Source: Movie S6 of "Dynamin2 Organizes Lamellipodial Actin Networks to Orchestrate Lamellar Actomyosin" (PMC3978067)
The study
The authors ask whether the large GTPase dynamin2 affects actin networks near the leading edge of living U2-OS human osteosarcoma cells. They deplete dynamin2 with siRNA and film fluorescently tagged cytoskeletal proteins.

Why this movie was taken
To compare the actin networks of the lamellipodium (thin protruding sheet at the cell edge) and the lamellum behind it, with and without dynamin2. Top panel, labelled si-cntl: cell given non-targeting control siRNA. Bottom panel, labelled si-dyn2: cell given dynamin2 siRNA. Both transiently express GFP-α-actinin, shown in greyscale; α-actinin crosslinks actin filaments and also accumulates at focal adhesions. Cells were plated on fibronectin and kept at 37°C. Spinning disc confocal, single focal plane, one frame every 5 s for about 10 min (121 frames); playback 100X real time. No clock is printed. A scale bar is drawn at top left, but its length is not stated for this movie.

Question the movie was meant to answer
How is GFP-α-actinin distributed at and behind the cell edge over time, how does it move, and does this differ between the two cells?

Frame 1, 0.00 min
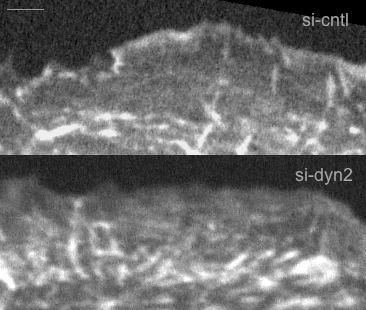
At the front of a spreading U2-OS cell, Arp2/3-branched actin polymerises against the membrane to form the lamellipodium. Behind it, the lamellum carries longer, myosin II-contracted bundles tied to fibronectin through focal adhesions. Alpha-actinin crosslinks filaments in both networks, so GFP-α-actinin reports where crosslinked actin is densest, and its movement can reveal network flow. Dynamin2, best known for pinching off endocytic vesicles, also associates with actin; depleting it tests whether it helps shape or separate these networks.

The control cell has its networks spatially sorted. GFP-α-actinin concentrates in a narrow, uneven rim along the edge, which is scalloped on one flank, as if protrusion differs locally. Behind lies a broad, dim zone crossed by a few radial bundles, and deeper still are strong plaques and segments parallel to the edge, probably adhesions and transverse arcs.

The dynamin2-depleted cell shows a smoother edge without a comparable rim. Its α-actinin is diffuse near the membrane and builds into a dense meshwork of short, variously oriented bundles, plus one large bright patch, deeper in the lamellum. One still from one cell per condition cannot separate a depletion effect from cell-to-cell variation or expression level, nor show which way either edge or network is moving.

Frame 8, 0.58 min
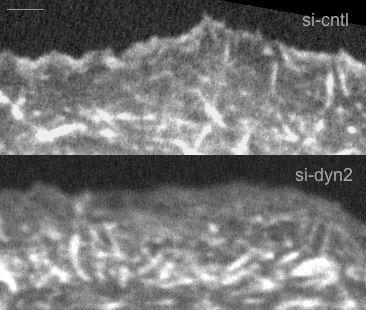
The control cell is remodelling its edge quickly and locally, probably through bursts of Arp2/3-driven actin assembly. On the scalloped flank, thin sheets push into the indentations, and by about 20 s they join into a gently wavy front. GFP-α-actinin concentrates in this new front, so crosslinking evidently keeps pace with protrusion. Part of the old rim is left well behind as a bright junction; a ruffle settling into the focal plane could add to the apparent speed. The neighbouring lobe meanwhile pulls back along one shoulder and sharpens to a tip, so the edge is not simply advancing. Deeper plaques and radial bundles stay put, as expected of structures anchored to the substrate, while one oblique bundle becomes longer and more continuous.

The dynamin2-depleted cell moves its edge less, without a bright rim, yet its actin is already streaming. Faint α-actinin texture flows inward at about 0.6 scale-bar lengths per minute just behind the membrane and still at about half that rate one bar length in, before slowing at the dense meshwork. This is retrograde flow reaching well into the cell. Faint edge-parallel segments appear ahead of the meshwork, perhaps filaments bundling into arcs. The control shows no comparable flow one bar length in.

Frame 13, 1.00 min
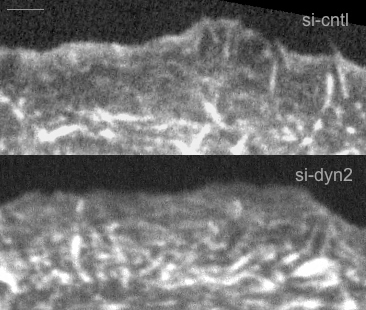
The control cell fills in its scalloped flank and then pushes out a broad bulge, probably as Arp2/3-driven assembly restarts where the edge had lagged. The indentations close within about 10-15 s. GFP-α-actinin was brightest at their bases; as the membrane advances, those patches remain just behind it and become more diffuse. This refines my earlier note: α-actinin here seems to mark slower or compacted parts of the edge as much as fresh protrusion. The adjacent lobe widens from a point to a blunt front, its dim new sheet crossed by short radial bundles. Deeper plaques mostly hold, although one near the flank thins, suggesting disassembly or loss of focus.

The dynamin2-depleted cell retracts at both shoulders while its middle roughly holds, still without a bright rim. Its margin keeps flowing inward, slowing steadily with depth rather than stopping at a sharp line. A chain of α-actinin parallel to the edge sits nearly still in this moving network for some 20 s, then fades rather than maturing into an arc. It may have been held briefly by an adhesion before letting go. The dense meshwork behind persists.

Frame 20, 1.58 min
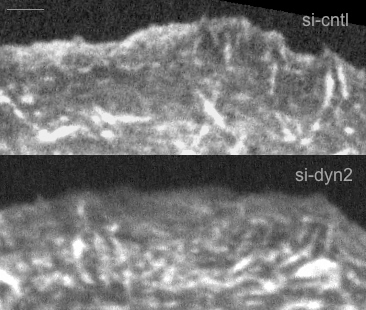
The control cell shifts its protrusion sideways: the front that bulged out earlier levels off, and after about 1.3 min the shoulder between it and the lobe swells forward into a convex sheet, as if actin assembly restarted there. GFP-α-actinin fills this sheet and brightens toward its edge, so fresh protrusion can carry crosslinker too, not only stalled edge. Behind the bulge, thin α-actinin segments parallel to the edge become clearer at the rear of the α-actinin-rich band. The clearest one barely moves over about 30 s. These may be early arcs forming where the lamellipodium meets the lamellum. A radial bundle in the lobe strengthens, while some deep plaques fade, through disassembly or loss of focus.

The dynamin2-depleted cell redistributes its edge modestly: the central dip fills, one shoulder retracts, the other squares off, and still no rim forms. A patch near the edge disperses and one elongated radial bundle condenses to a compact spot, yet the dense meshwork and large patch persist.

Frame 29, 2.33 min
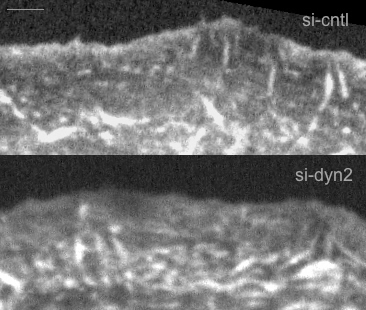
The control cell sorts its front into two α-actinin populations. The broad band behind the former bulge narrows to a thin rim as the front flattens and settles back slightly, probably because assembly slows while its rear network disassembles or compacts. Behind it, the edge-parallel segments stand out as a broken row of short pieces sitting slightly farther back than at 1.58 min. This is weak evidence for slow inward movement, suggesting the near-stationary arc I described may be drifting.

On the lobe's other side, the notch rounds out through a small α-actinin-rich bump at about 2 min, then fills into a continuous sheet by 2.3 min. The radial bundles beneath hardly move, consistent with anchorage to adhesions.

The dynamin2-depleted cell retracts its central front and rounds one corner as the adjacent flank advances. Its α-actinin stays diffuse at the margin, thinning locally. Faint edge-parallel streaks ahead of the meshwork ride inward with the retrograde flow and slow as they near it, so the meshwork is probably fed by actin swept back from the margin. The compact spot narrows and elongates, so its condensation was not lasting.

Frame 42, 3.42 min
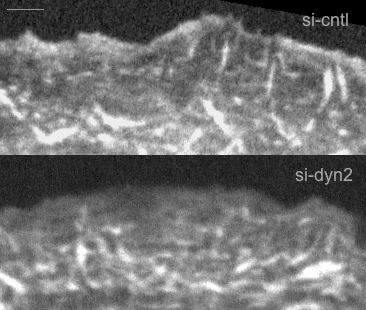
The control cell restarts protrusion on its flattened flank, probably through a new round of Arp2/3-driven assembly. A small spike there disappears by about 3 min. From about 2.7 min an α-actinin-rich peak slides along the edge from the flank's outer end toward the lobe at nearly one scale-bar length per minute, so protrusion here travels sideways as well as forward. By 3.25 min a second sheet rises ahead of it, leaving two bulges separated by a dip. GFP-α-actinin spreads from the narrow rim into a broader band filling both bulges.

The clearest edge-parallel segment behind persists, lengthened and only slightly farther inward, while the actin in the band flows back several times faster. Lamellipodial and lamellar actin therefore move separately. The lobe's radial bundles hold, but a deep extension of one breaks into pieces.

The dynamin2-depleted cell advances its centre while both flanks retract and a notch opens beside one corner. Its new sheet is dim and rimless, so protrusion continues without marked α-actinin enrichment. Short fragments drift inward ahead of a meshwork that looks sparser, though focus drift or bleaching could contribute. Here fast margin and slow interior grade into each other.

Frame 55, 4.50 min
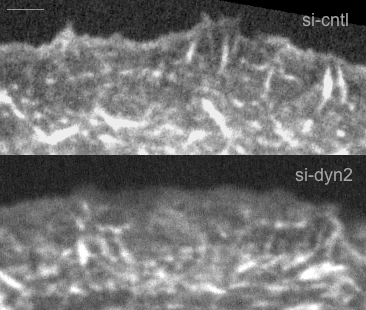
The control cell ends its protrusion burst, and its edge network thins back toward a rim as Arp2/3 assembly probably falls behind disassembly and retraction. The α-actinin-rich peak keeps sliding along the flank toward the lobe, running into the second bulge by about 3.75-4 min and filling a broad band. The outer flank behind it withdraws, so the small peak left at 4.5 min is this same travelling protrusion rather than a remnant. The lobe loses height along one side, while thin spikes remain at its tip in front of radial bundles, perhaps bundled actin resisting retraction. Behind, the edge-parallel row reaches toward the lobe but barely moves inward, so it is largely decoupled from the edge cycle.

The dynamin2-depleted cell fills its notch late in the interval and advances the opposite flank, still rimless. An edge-parallel bundle forms near the former notch by 3.75 min, fades except at its outer end by about 4.1 min, and partly re-forms by 4.5 min, holding its depth while surrounding actin streams inward. It probably sits on an adhesion. As the nearby corner retracts, curved bundles there brighten, possibly by compaction.

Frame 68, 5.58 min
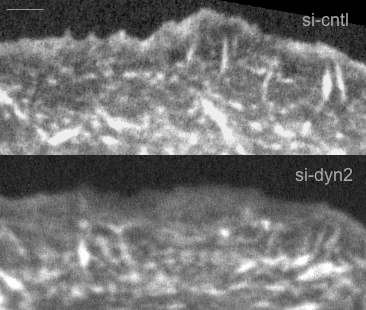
The control cell re-advances its lobe, probably as branched actin assembly restarts between existing bundles. The spikes at its tip persist until about 5 min. Membrane then fills the gaps between them, and by 5.6 min a rounded cap with a broad GFP-α-actinin-rich margin projects beyond. The spikes I read as resisting retraction may also have served as a scaffold for this regrowth. The radial bundles beneath stay put and the edge-parallel row barely moves, strengthening the case that this rear actin is decoupled from the edge cycle. On the neighbouring flank, the travelling peak spreads into a broad front by about 4.8 min and then breaks into small spikes, two of which go on sliding toward the lobe. One arm of a deep V-shaped plaque thins, through partial disassembly or loss of focus.

The dynamin2-depleted cell rounds out its retracted corner with dim, rimless sheet, and the curved bundles there give way to short radial ones. Its edge-parallel bundle breaks into spots by about 4.8 min, far shorter-lived than the control row. Central streaks are carried inward and merge with the meshwork instead of parking as a stable row.

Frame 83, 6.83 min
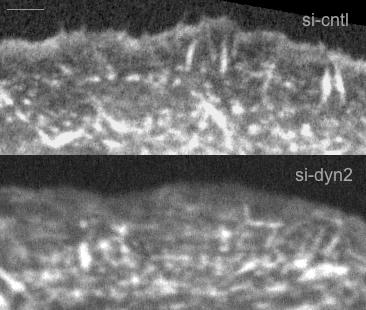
The control cell passes protrusion from its lobe to the neighbouring flank, probably as Arp2/3-driven assembly falls behind retraction in one place and resumes in the other. Its lobe widens until about 6.0 min as spikes sliding along the flank run into its base. By 6.4 min its α-actinin-rich cap has become thinner and spiky, one spike climbing the lobe's slope toward its apex, and it then settles back to a narrow rim over the still-anchored radial bundles. The flank is smoother at 6.0 min, and by 6.4 min a new bulge rises there. Beneath it, a faint oblique strand lengthens from the edge-parallel row toward the bulge, perhaps a new radial bundle. The row itself slips inward only slightly over 75 s. The thinned arm of the V-shaped plaque brightens again.

The dynamin2-depleted cell advances one flank with dim, rimless sheet. Its opposite corner withdraws by about 6.2 min, brightening a curved bundle, then spreads again, supporting compaction. A short edge-parallel segment with an outward-hooked end forms by about 6.25 min, close to where the 3.75 min bundle lay, and lasts to 6.83 min while the network around it flows inward. One spot thus seems to capture bundles repeatedly.

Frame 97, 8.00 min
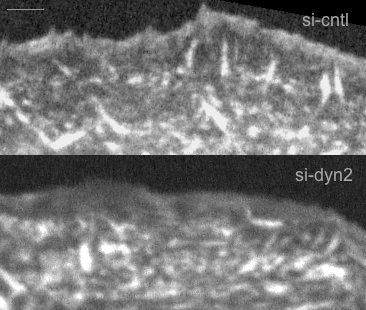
The control cell swings protrusion back to its lobe, probably because Arp2/3-driven assembly resumes there as it wanes on the neighbouring flank. The spike that had been climbing the lobe's slope reaches its tip by about 7.4 min and stops there, while sheet fills the slope beside it into a nearly straight front with an α-actinin-rich margin. A second small spike follows along the flank, so protrusions keep moving laterally toward the lobe. The flank's broad band is smooth at 7.25 min, then recedes into a spiky edge. The oblique strand sharpens at 7.0 min and later fragments, so it has not matured into the radial bundle I suggested. The edge-parallel row and lobe bundles barely move, while one branched bundle beyond the lobe brightens.

The dynamin2-depleted cell fills its notch by about 7.4 min, then bulges there as its centre retracts. The new sheet is dim and rimless, and α-actinin brightens in the meshwork behind it. Its edge-parallel segment strengthens in place for over a minute against continuing inward flow, as an anchored bundle would. Short lifetime therefore does not reliably distinguish the two cells; deep fast flow and the lack of a continuous row may.

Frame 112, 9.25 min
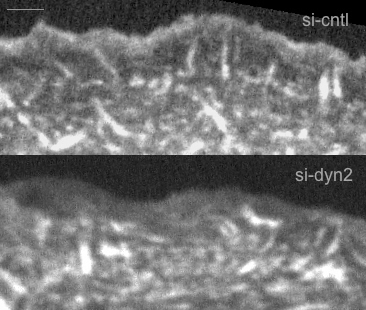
The control cell completes its lobe and restarts its flank, probably as Arp2/3-driven assembly fills the gaps between projections. By about 8.7 min the lobe's tip spike is absorbed into a rounded dome with an α-actinin-rich rim. A small bump that has slid up its shoulder merges into a smooth slope by 9.0 min. On the flank a new peak travels inward from the outer end toward the lobe, repeating the earlier lateral movement, and a second bulge rises ahead of it. Beneath that bulge the oblique strand re-forms and lengthens toward the edge, so its earlier fragmentation was not final and a nascent radial bundle is again plausible. The edge-parallel row still barely moves.

The dynamin2-depleted cell builds a broad diffuse α-actinin patch at one flank by 8.7 min, perhaps a thickened ruffle. The patch then shrinks, and dim, rimless sheet occupies the margin as a neighbouring dip deepens and the opposite corner advances. Its edge-parallel segment persists with its outer end hooked toward the edge, holding position although nearby actin still streams inward; another thin strand extends by 9.0 min, then weakens. Thus bundles form here too, but without the control's continuous ordering.

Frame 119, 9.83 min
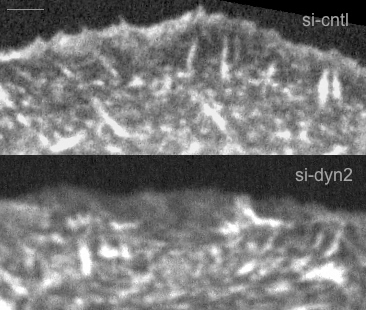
The control cell withdraws its outer flank while filling the dip beside its lobe, probably as Arp2/3-driven assembly fails at one site and continues at the next. GFP-α-actinin condenses into a bright, narrow rim on the retracting flank from about 9.4 min, but stays in a broader band where the front advances, supporting compaction as one source of rim brightness. The lobe sharpens to a spiked tip by 9.5 min. Beneath this reshaping, the radial bundles and edge-parallel row stay put, though the oblique strand shortens.

The dynamin2-depleted cell also levels its edge: one flank retracts and its central dip fills with dim sheet by 9.75 min. Diffuse α-actinin brightens in the retracting flank without forming a comparable rim. The bent segment extends almost to the membrane, and a patch beside it condenses by 9.67 min, so stable bundles here lie irregularly close to the edge. Protrusion persists, but this cell lacks the control's clear spatial sorting; one pair cannot establish cause.

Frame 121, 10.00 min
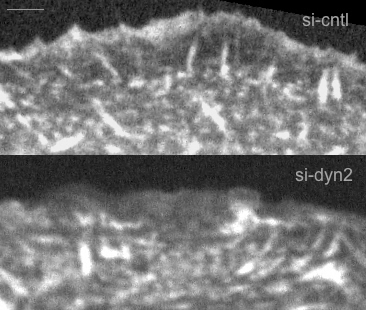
The control cell keeps redistributing protrusion within seconds, probably as local Arp2/3-driven assembly shifts. On its flank, a low bump becomes a small α-actinin-rich peak by 10.0 min. The lobe's spiked tip blunts as sheet fills the slope beside it, carrying a broad GFP-α-actinin band. The oblique strand becomes clearer and longer again, keeping a nascent radial bundle plausible, while the lobe's two main bundles and the edge-parallel row hold position.

The dynamin2-depleted cell pushes a small rounded bulge beyond its bent segment. The segment and the neighbouring patch first join into a Y-shaped structure at 9.92 min, then gather into a bright mass at the bulge's base as the arm toward the membrane loses definition. Local contraction or crosslinking could do this; a ruffle rising through the focal plane is an alternative. That outer arm was less stable than I implied. The bulge itself stays dim, with only a faint outline, so α-actinin here again concentrates behind protrusion rather than in a bright rim.

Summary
U2-OS cells move their edge by assembling branched actin at the membrane, while bundled, adhesion-anchored actin holds the lamellum behind. The control cell kept these layers spatially distinct. Its flank filled in during the first minute; protrusion then alternated between flank and lobe, and from about 2.7 min small peaks and spikes repeatedly slid along the flank toward the lobe at up to about one scale-bar length per minute. GFP-α-actinin formed a rim that widened during many advances (1.58, about 4, 8.0 and 10.0 min) and narrowed when the edge stalled or retracted (2.33, 4.5 min). A broken edge-parallel row appeared by about 1.6 min and persisted. I called this row nearly stationary, and it is slow: it crept inward about a third of a bar length by 10.0 min, together with the deep plaques.

The dynamin2-depleted cell also advanced and retracted locally, but its sheet stayed dim and mostly rimless. Throughout the movie α-actinin streamed inward from its margin into a dense, irregular meshwork, a flow I did not recognise at first. Edge-parallel bundles appeared near one site at about 0.7 and 3.75 min and faded; one formed there by about 6.25 min, persisted, and was reshaped into a bright mass by 10.0 min.

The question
The movie answers it for these two cells. In the control, α-actinin lies in an edge band, a dimmer zone, a slow row and deeper plaques. Inward flow averages about 0.4 bar lengths per minute within the band, falls to about 0.1 one bar length from the edge, and is about 0.04 in the row. In the depleted cell, flow is about 0.6 just behind the edge and still near 0.3 one bar length in; it drops to about 0.1 only some two bar lengths in. Fast flow therefore reaches about twice as deep, and slows gradually instead of ending at a row. Marginal α-actinin is brighter than the zone behind in the control and dimmer in the depleted cell.

The study's other paired movies (S1 and S7, tagged α-actinin) also show flow persisting farther back in the depleted cell. Their depleted cells do not have dimmer margins than their controls, so the missing rim may be particular to this cell. One cell per condition here, without rescue or matched expression, cannot show that dynamin2 loss is the cause.

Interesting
1. In the depleted cell, streaks of α-actinin travel from the margin into the meshwork without stopping at a row. Dynamin2 may help end fast flow by organising filaments before they reach adhesions; in spreading fibroblasts, new adhesions locally slow the flow and set the boundary [PMC2535565]. I am confident of the flow but not of the mechanism. Actin speckles with paxillin, and rescue with a dynamin2 mutant that supports endocytosis but not actin remodelling, would test it.

2. In the control cell, peaks slide along the edge toward the lobe. Obliquely oriented bundles swept by retrograde flow could do this, as could a travelling wave of Arp2/3 activation. The motion is clear; the cause is not. Co-imaging a filopodial tip marker and an Arp2/3 marker would separate them.

3. One site in the depleted cell holds edge-parallel bundles still while actin flows past, then gathers them into a bright mass beneath a bulge at 9.9-10.0 min. An adhesion probably anchors them; the final gathering could be contraction or a ruffle entering focus. Confidence in the anchor is moderate, in the gathering low, since it happens once. Paxillin, myosin II and fast z-stacks would distinguish these.

